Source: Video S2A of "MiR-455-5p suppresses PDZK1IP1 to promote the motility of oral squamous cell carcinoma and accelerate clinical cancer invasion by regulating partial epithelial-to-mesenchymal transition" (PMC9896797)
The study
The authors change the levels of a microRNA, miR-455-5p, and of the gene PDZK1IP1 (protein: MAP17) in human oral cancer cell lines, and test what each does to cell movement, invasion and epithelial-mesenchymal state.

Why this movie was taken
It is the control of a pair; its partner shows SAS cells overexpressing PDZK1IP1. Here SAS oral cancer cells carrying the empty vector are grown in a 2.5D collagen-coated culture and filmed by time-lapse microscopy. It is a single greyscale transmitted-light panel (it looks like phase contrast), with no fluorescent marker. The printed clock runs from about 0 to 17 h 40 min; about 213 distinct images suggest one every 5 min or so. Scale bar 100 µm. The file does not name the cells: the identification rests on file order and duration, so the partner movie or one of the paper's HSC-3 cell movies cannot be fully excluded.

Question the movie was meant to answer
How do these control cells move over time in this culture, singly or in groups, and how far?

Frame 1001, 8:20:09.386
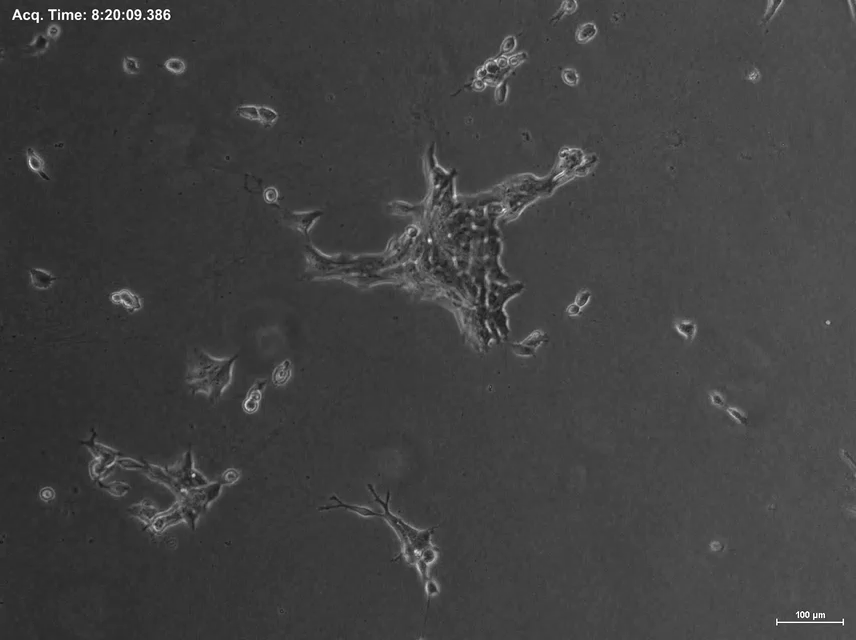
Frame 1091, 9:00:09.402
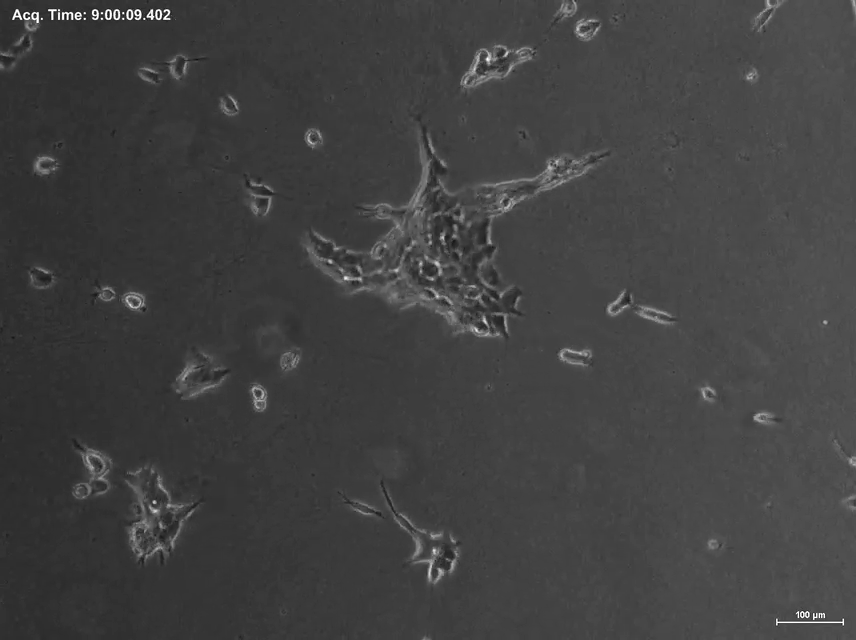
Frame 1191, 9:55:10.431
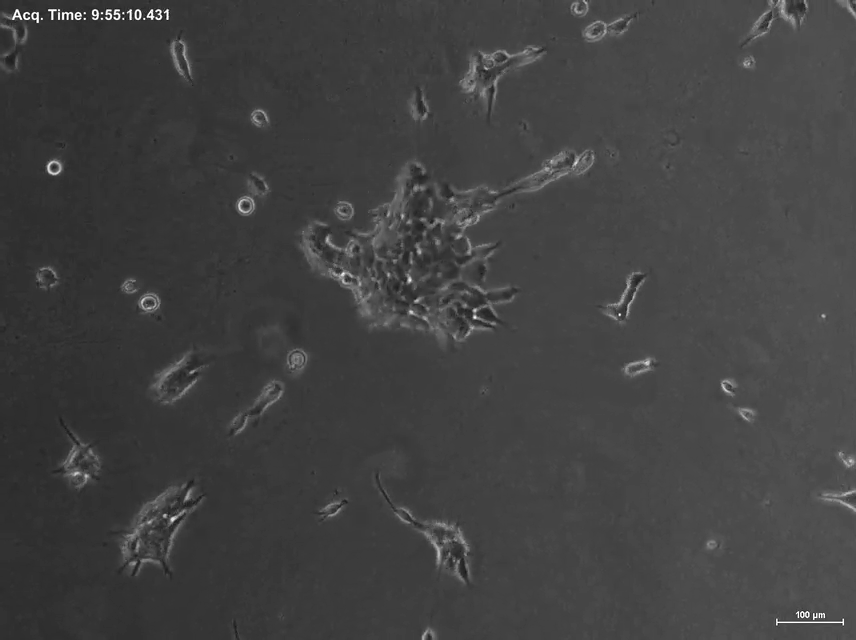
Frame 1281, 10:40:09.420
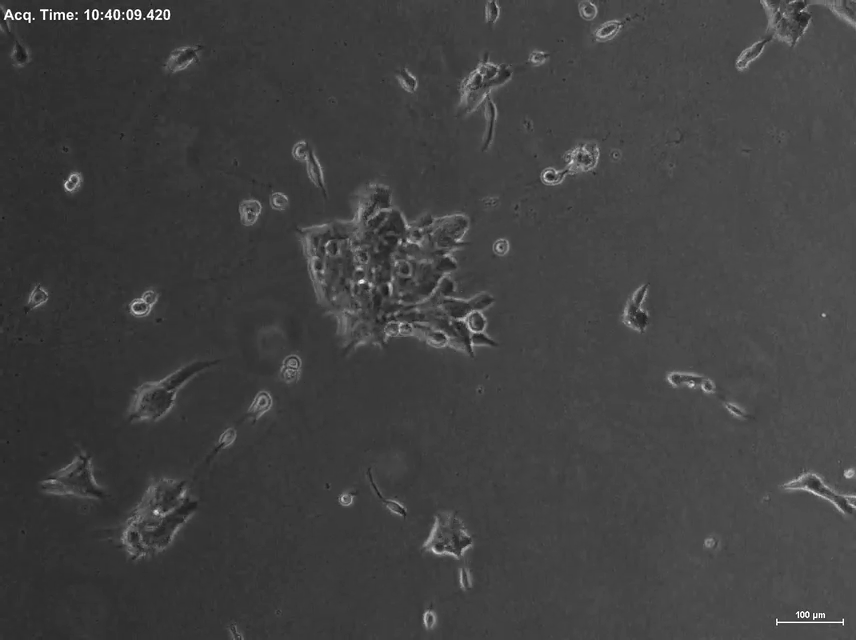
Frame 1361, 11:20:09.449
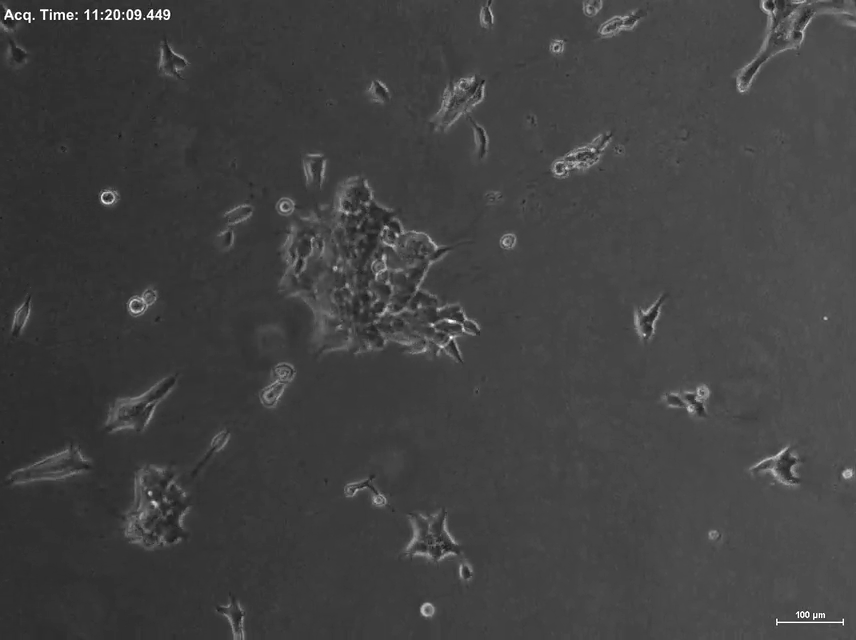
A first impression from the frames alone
The island keeps a lasting front-rear asymmetry: broad smooth edge on the side it moves toward, spikes and arms on the other. Frames: after about 8:20 the island's centre shifts about 330 µm, mainly left at first, while a static speck near the right border stays put, so this is not stage drift. For much of this period the left margin is broad and smooth or sheet-like, whereas the right carries pointed fingers, stretched necks, the window and repeatedly breaking arms. A similar asymmetry was already visible near 3:15. The notes usually read the right-hand spikes as outward pulling. Inference: many could instead be trailing attachments stretched as the body leaves, with a few true leaders, such as the late right arm whose tip does advance. Known: migrating clusters can polarise as one unit, with a front and a contractile rear. What sets the direction here is unknown. Left-sided recruitment and uneven spreading could produce part of the shift.

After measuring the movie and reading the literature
Cancer cell island glides left as one unit
In one movie, one large island of oral cancer cells wanders for about seven hours and then travels left as a unit, its advancing side becoming smoother than its trailing side, but the trailing spikes are a mixture of dragged attachments and true outgrowths.

This rests on one island in one movie, and two parts of the first reader's claim did not hold as stated. The left side is not smooth from 8:20; until about 10 h it is itself an arm. And most right-hand spikes could not be shown to be trailing attachments: of ten tracked right tips, four advanced over the matrix, two were static and four retreated, only one of these more slowly than the body.

What holds is the journey. The island wanders for about seven hours, then its centre moves 218 µm left and 55 µm down between 8.3 and 14 h, and 260 and 122 µm by 16 h. Four of four background specks show no net travel, and 52 neighbouring objects have no common drift. Texture inside the island flows left at about 20-39 µm/h at every position across its width from 8.3 to 14 h, and that flow accounts for about four fifths of the shift. The right edge follows until about 13 h. One-sided recruitment cannot do this. Later the right edge stalls, the island enlarges, turns down and merges with the lower-left clump; the stated ~330 µm includes that.

The margin asymmetry appears from about 10 h. Right-hand contour peaks outnumber left ones in 78% of frames at 10-16 h, but edge roughness separates clearly only after 14 h. Residual-arm length showed no difference, and a curvature count favoured the left, with visible segmentation errors. By eye the left sheet and right spikes are plain, with some left spikes too.

One right arm is a clear tether: its tip moved 17 µm outward while its base withdrew 109 µm. The rear as a whole is mixed. On the left, eight of nine tips advanced.

The cause of direction is untested. A left arm was present by 5.8 h and flow turned left near 7 h, but shape skew predicted the next half-hour's flow in only 8 of 15 hours, which is chance. Contact with the lower-left chain came near 11.6 h, too late to start the move; tension through the gel, a matrix cue and plain chance remain. Contractility and signalling are invisible here.

The paper draws this island's displacement in Fig 5B and calls the migration collective; I found no description of its margins. Persistent uncued migration of squamous carcinoma clusters is published (PMC5253696). The smaller S2B island did not persist, and the HSC-3 movies cannot test it. This is an ordinary example, measured.

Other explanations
1) Stage or gel drift: rejected (<3%); 4 of 4 specks without net travel, 52 neighbours no mean drift. 2) Left-side recruitment or uneven spreading alone: rejected for 8.3-14 h (~5%); interior moves and rear retreats. It can supply roughly a fifth of the shift, and expansion plus merger weigh more after 14 h. 3) Pull towards the lower-left clump (~25%): cell chain joins near 11.6 h (overlay), over 4 h after leftward flow began, so contact did not start it; earlier tension through the gel is untested; flow turns downward (~28 µm/h) after about 13.5 h, towards the clump, in favour. 4) Stiffness, fibre alignment or gel slope (~15%): not testable; 52 neighbours show no common direction, which does not exclude a cue felt only by a large cluster. 5) Chance persistence (~35%): n = 1, not excluded. Rivals 3-5 are rivals for the cause of direction, not for the movement itself.

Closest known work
Nearest: PMC5253696 (opened, passages). Head-and-neck squamous carcinoma clusters on fibroblast-derived fibronectin-rich matrix move collectively and persistently in a single direction without a soluble gradient. Same: carcinoma type, clusters, no imposed cue. Differs: cell line, matrix; no comparison of front and rear margin spikes in the passages read. What is left as new: only the tip-by-tip account of this one island's rear. PMC12822358 (opened, passages): neural crest clusters with front protrusions and contractile rear cable; guided by SDF1, with force data. PMC8786814 (opened, passages): theory in which one edge may recede while the cluster expands; needs a stiffness gradient. PMC11717197 (opened, passages): MCF10A groups on aligned collagen acting as one polarised unit; patterned monolayer, not a free island. The paper's ref 24 (Li et al., SAS in 2.5D) was not found by search and not read; it may show similar movies.

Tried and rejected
Residual-protrusion length by sector: no left-right difference, and no correlation with velocity (r -0.14, inside circular-shift null -0.41 to 0.56). Fine local-contrast mask: fragmented the body; discarded. Curvature-tip counter: result ran against the claim, but overlays show errors on both margins. Contour peaks were kept after the others disagreed, so the asymmetry figure is method-dependent and post hoc. Arm-steers-body test: 8 of 15 hours, chance; zero-lag r -0.19, inside null (|r| 0.29). Within 0-8.3 h skew led flow by 0.5 h at r 0.60, but within 8.3-15.8 h it was -0.39 at 0.5 h and -0.59 at 1 h (opposite sign); too few independent events, not used. First drift script failed; one template pass locked on moving cells; replaced by a check. Not possible here: traction, Rac/Rho, myosin, more islands.

